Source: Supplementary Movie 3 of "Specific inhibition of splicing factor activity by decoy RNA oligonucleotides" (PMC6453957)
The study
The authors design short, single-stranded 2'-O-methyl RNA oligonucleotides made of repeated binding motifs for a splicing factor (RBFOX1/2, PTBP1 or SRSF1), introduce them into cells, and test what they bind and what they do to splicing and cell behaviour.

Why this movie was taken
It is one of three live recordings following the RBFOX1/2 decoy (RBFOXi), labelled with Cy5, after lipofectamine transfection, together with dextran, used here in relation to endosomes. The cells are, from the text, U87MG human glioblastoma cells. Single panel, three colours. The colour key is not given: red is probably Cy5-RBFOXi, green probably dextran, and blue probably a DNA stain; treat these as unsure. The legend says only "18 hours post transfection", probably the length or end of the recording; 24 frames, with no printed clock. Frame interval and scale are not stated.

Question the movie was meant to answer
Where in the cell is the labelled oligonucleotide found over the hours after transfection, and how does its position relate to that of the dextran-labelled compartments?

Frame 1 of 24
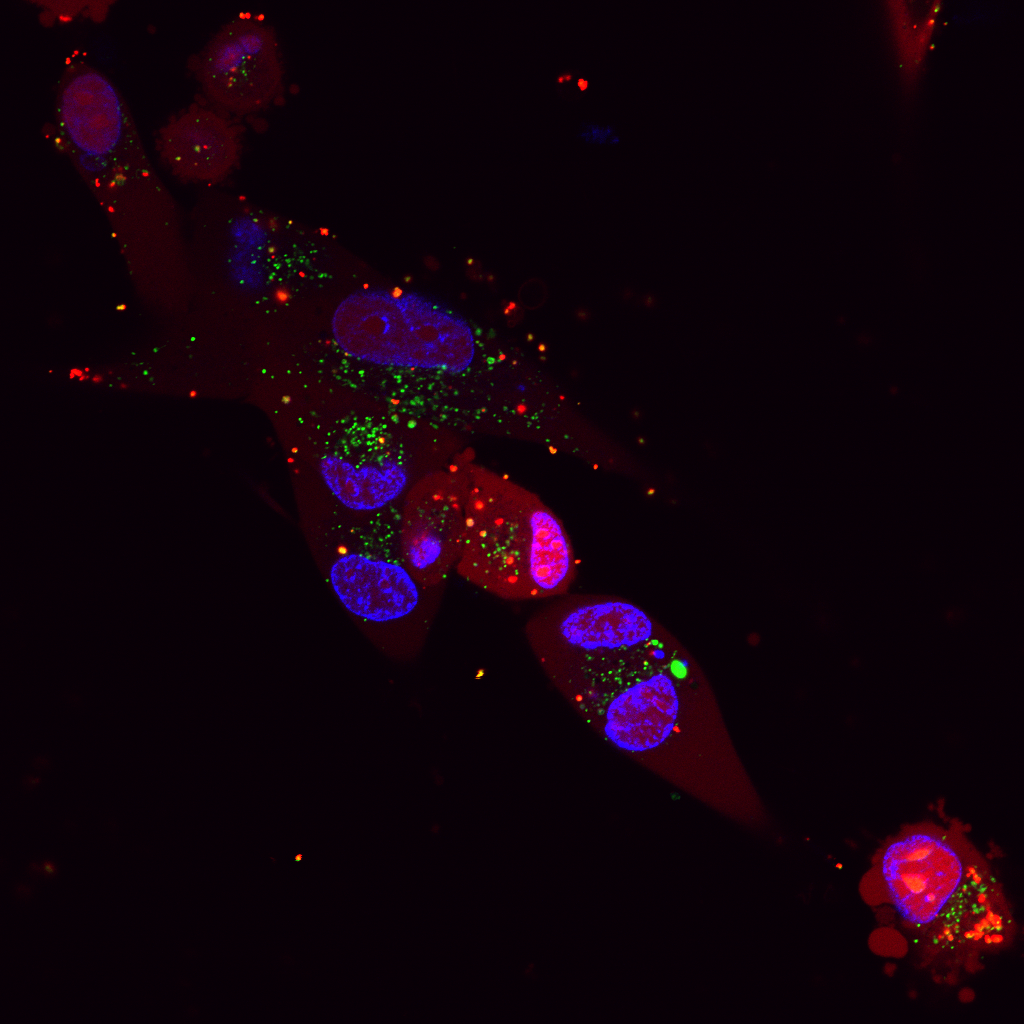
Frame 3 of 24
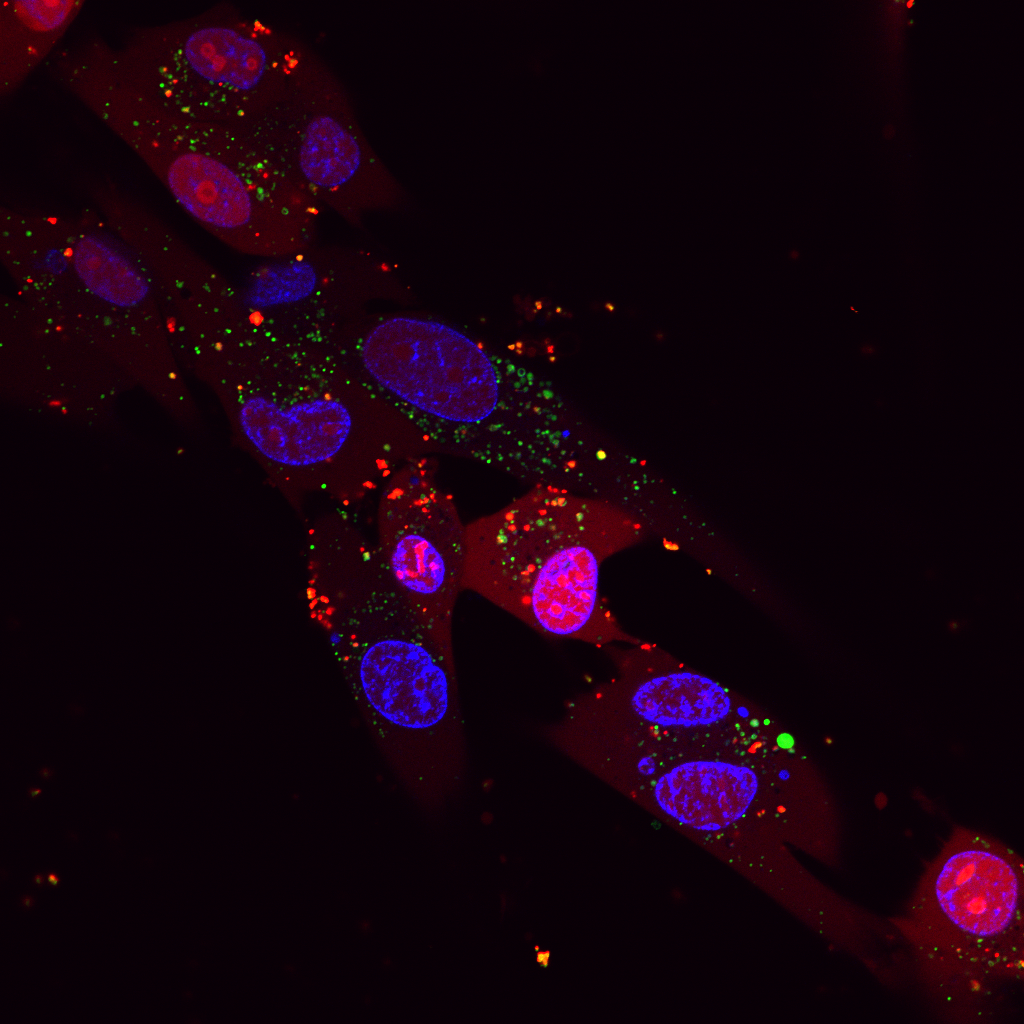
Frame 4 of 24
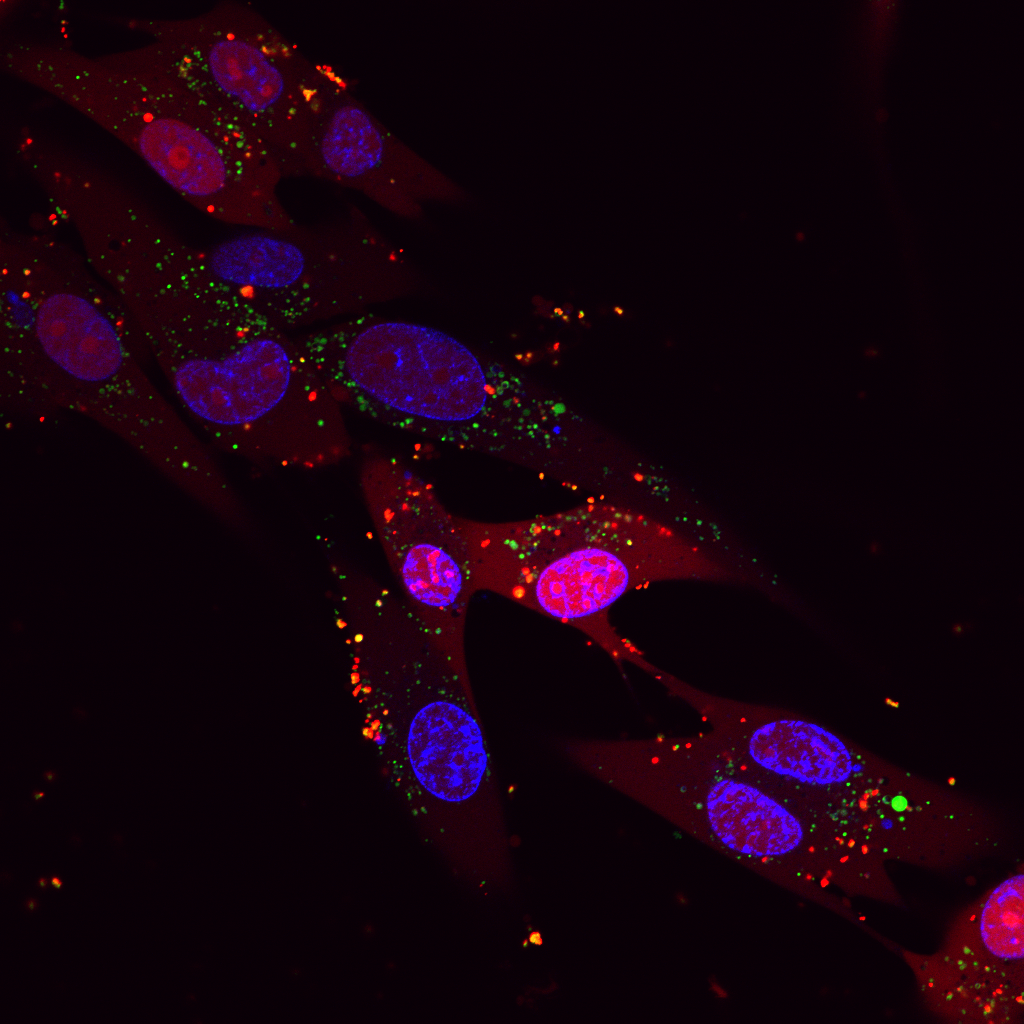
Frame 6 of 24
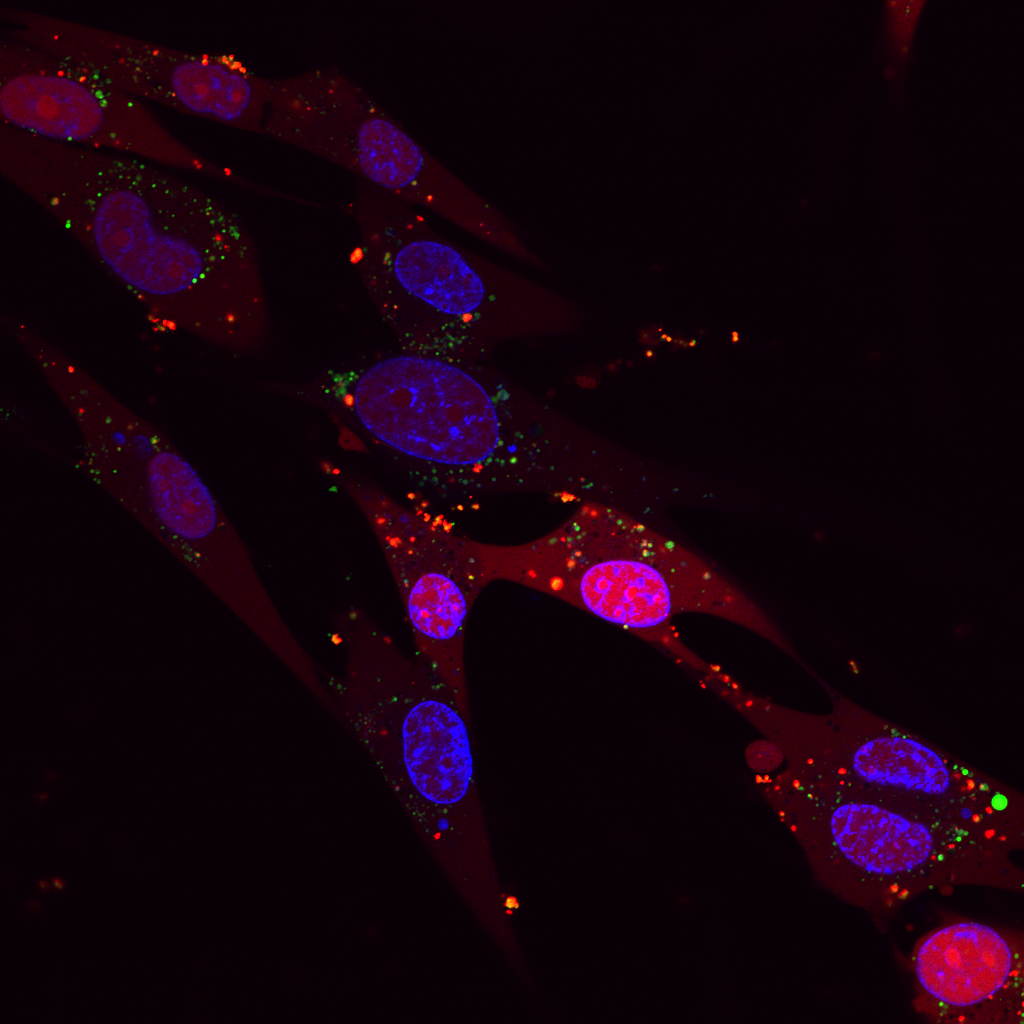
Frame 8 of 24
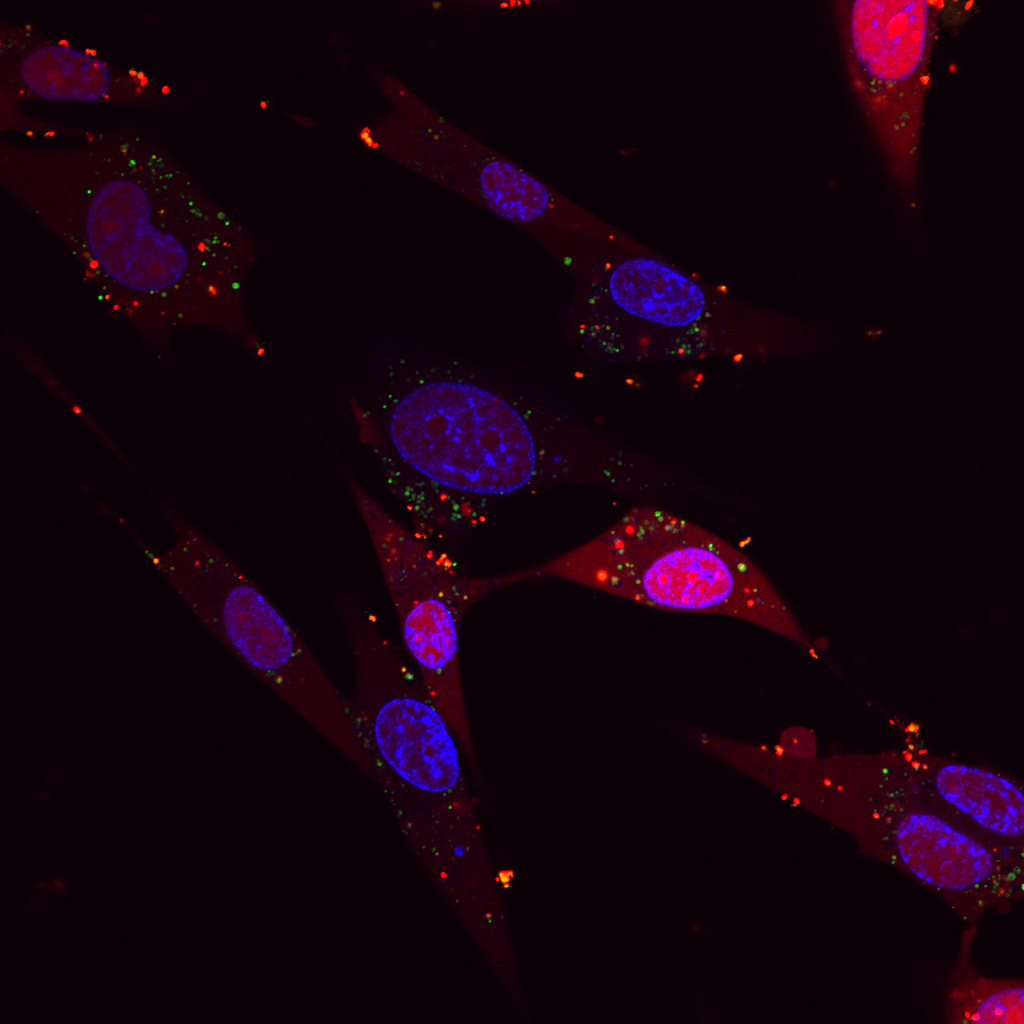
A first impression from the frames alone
Nuclear enrichment appears stronger in heavily loaded cells, opposite to a small high-affinity sink. By eye, heavily loaded cells have nuclei much brighter in Cy5 than their cytoplasm. Several modestly loaded cells do not: at frames 18 to 23 the nucleus of the elongated upper cell is hardly above its cytoplasm. If a limited number of high-affinity nuclear sites held the decoy, low doses should be the most nuclear and high doses should overflow. The apparent trend instead suggests an abundant low-affinity nuclear store, condensation above a threshold, or loaded cells that differ in import or in how intact their oligonucleotide is. Display floor, saturation and cell thickness could mimic it, and I have not measured it.

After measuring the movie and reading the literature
Nuclear share rises little, if any, with load
In three recordings, lightly and heavily loaded glioblastoma cells held the labelled RNA decoy at similar typical nucleus-to-cytoplasm ratios (about 2.3 and 2.4 to 1), so most of the contrast seen by eye is a display effect, although unusually high ratios were commoner in the heavily loaded cells.

What the claim needs most cannot be run: there is no scrambled oligonucleotide, free dye, volume tracer or RBFOX-depleted movie, so why the decoy is nuclear stays untested. What can be checked is whether the nuclear share rises with load.

I tracked nuclei in all three recordings and compared background-subtracted Cy5 in nucleus and perinuclear ring. Of 38 nuclei kept, 27 have a ratio within 25% of 2.3, 11 are higher and none lower. Typical values barely differ with load: 2.27 in the lowest third, 2.40 in the highest, rho 0.25, p 0.13. The reader's example cell is at 1.8 to 2.2, not 'hardly above' its cytoplasm. The eye is led by absolute differences, 30 grey levels in light cells and 80 in heavy ones, and by an additive floor.

Several results speak against a strictly constant ratio. Of the 11 high ratios, 9 are in the more loaded half and 2 in the less loaded half; removing likely sister nuclei gives rho 0.36, p 0.041. Over 27 nuclei in frames 2 to 8 the ratio rises with load (rho 0.68; halves 2.38 and 3.10), significant alone only in Movie 2. It falls to rho 0.27, p 0.18 with cytoplasm read beside the nucleus, and is not significant later. That could be thin outer cytoplasm, or nuclear blur hiding a real effect. Some Hoechst bleed is possible; correcting for it would make the trend significant but keep it small, 1.93 against 2.10 at the largest value tried. In the other direction, the rank test is biased: shuffled ratios give a false positive in 18 to 22% of runs. Dose exponents of 0.15 would be found in 89% of runs, 0.3 in all.

So a large dose effect is unlikely in these nuclei, and a small one is open. Near-proportional sharing over threefold load is compatible with an abundant, unsaturated nuclear store and disfavours a small tight sink as the main store; both are inference. Within single cells nuclear signal follows cytoplasm weakly (slope 0.28). The ratio also drifts down over time (15 of 21 tracks), together with nuclear shrinkage.

The paper reports nuclear localisation and at least 23% nuclear oligonucleotide in 213 cells. Supplementary Figs 1A, 2, 3A and 3B show no ratio against load; Supplementary Data 1 I could not open. PMC6344898 already describes diffusion and nuclear retention for LNA oligonucleotides. The visual trend is mostly a display effect, so interest is low.

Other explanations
1) Small tight sink that overflows, as the main store: predicts lower ratios at high load. Not seen across nuclei: high ratios are commoner in loaded cells. AGAINST my rejection: within tracks the slope of logN on logC is only 0.28; this mixes time, shape and dying, so saturation within a cell is not excluded. About 0.07.
2) Store that condenses above a threshold: needs a step or slope well above 1. Early slope 1.29 with the main ring, 0.98 with the near ring; no formal step test was run. About 0.10.
3) Loaded cells with better import or more intact oligo: fits the early trend and the 9 vs 2 count; no oligo-integrity readout. About 0.15.
4) Geometry or ring choice for the early residual: the near ring weakens the trend, but nuclear blur into that ring would also weaken a real one, so this is not decisive. About 0.5 for the residual.
5) Hoechst bleed into Cy5: not excluded. A faint blue smear without a visible red cell reads 4-6 red levels above surroundings at about 28 blue, though it may carry some Cy5. Red-blue anticorrelation within nuclei (-0.56) does not settle it, since the decoy may avoid dense chromatin; the Hoechst-only panel is black. If 0.1-0.2 of blue bled through, the trend would be significant (rho 0.41-0.54) but still small: 2.08 vs 2.22 or 1.93 vs 2.10. This counts against a strictly flat ratio.

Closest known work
Nearest, PMC6344898 (opened, passages): microinjected LNA-ASOs enter the nucleus without ATP dependence and are retained by binding; a dextran tracer spreads evenly. Same: nuclear enrichment by a large store. Differs: LNA, MCF-7, injection, and no per-cell ratio-versus-load in passages read. Left as new: only that descriptive relation for a 2'-O-methyl decoy in U87MG, 38 nuclei, without controls.
PMC6987631 (opened, passages): LNA molecules per nucleus over a dose series, bulk HeLa fractionation; no single-cell ratio.
PMC7933600 (opened, passages): Lipofectamine, live Huh-7, nuclear and cytosolic intensities; asks about strand separation. Free dye was not detectable in its cells.
PMC9019733 (search hit only): nuclear inclusions with phosphorothioate oligos; different chemistry.

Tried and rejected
Corrected from my first version: (a) load range is about threefold in cytoplasm, not fourfold; (b) Hoechst bleed was called unlikely although a check showed raised red in a blue-only object; now left open; (c) the sensitivity test was run on data already carrying a trend; repeated on shuffled ratios, it also revealed an 18-22% false-positive rate; (d) 'flat' narrowed to 'small', because of the 9 of 19 vs 2 of 19 count and the thinned-set p 0.041.
Other measurements: unfiltered segmentation gave falling ratios in the other movies (rho -0.30 to -0.35), which I attribute to dying cells and false nuclei by my own judgement; including the 8 dropped tracks gives rho 0.26, p 0.08 vs load and -0.09 vs C. Background offsets, local background (median 1 grey level above global), modes, area covariate and dropping four thin-ring nuclei were tried; the early trend survives all except a +6 offset (p 0.055) and the near ring. Bleaching alone does not fit the drift, since cytoplasm rises. Checks: a script that returned nothing. Limits: compressed 8-bit exports, one plane, no independent check of segmentation.

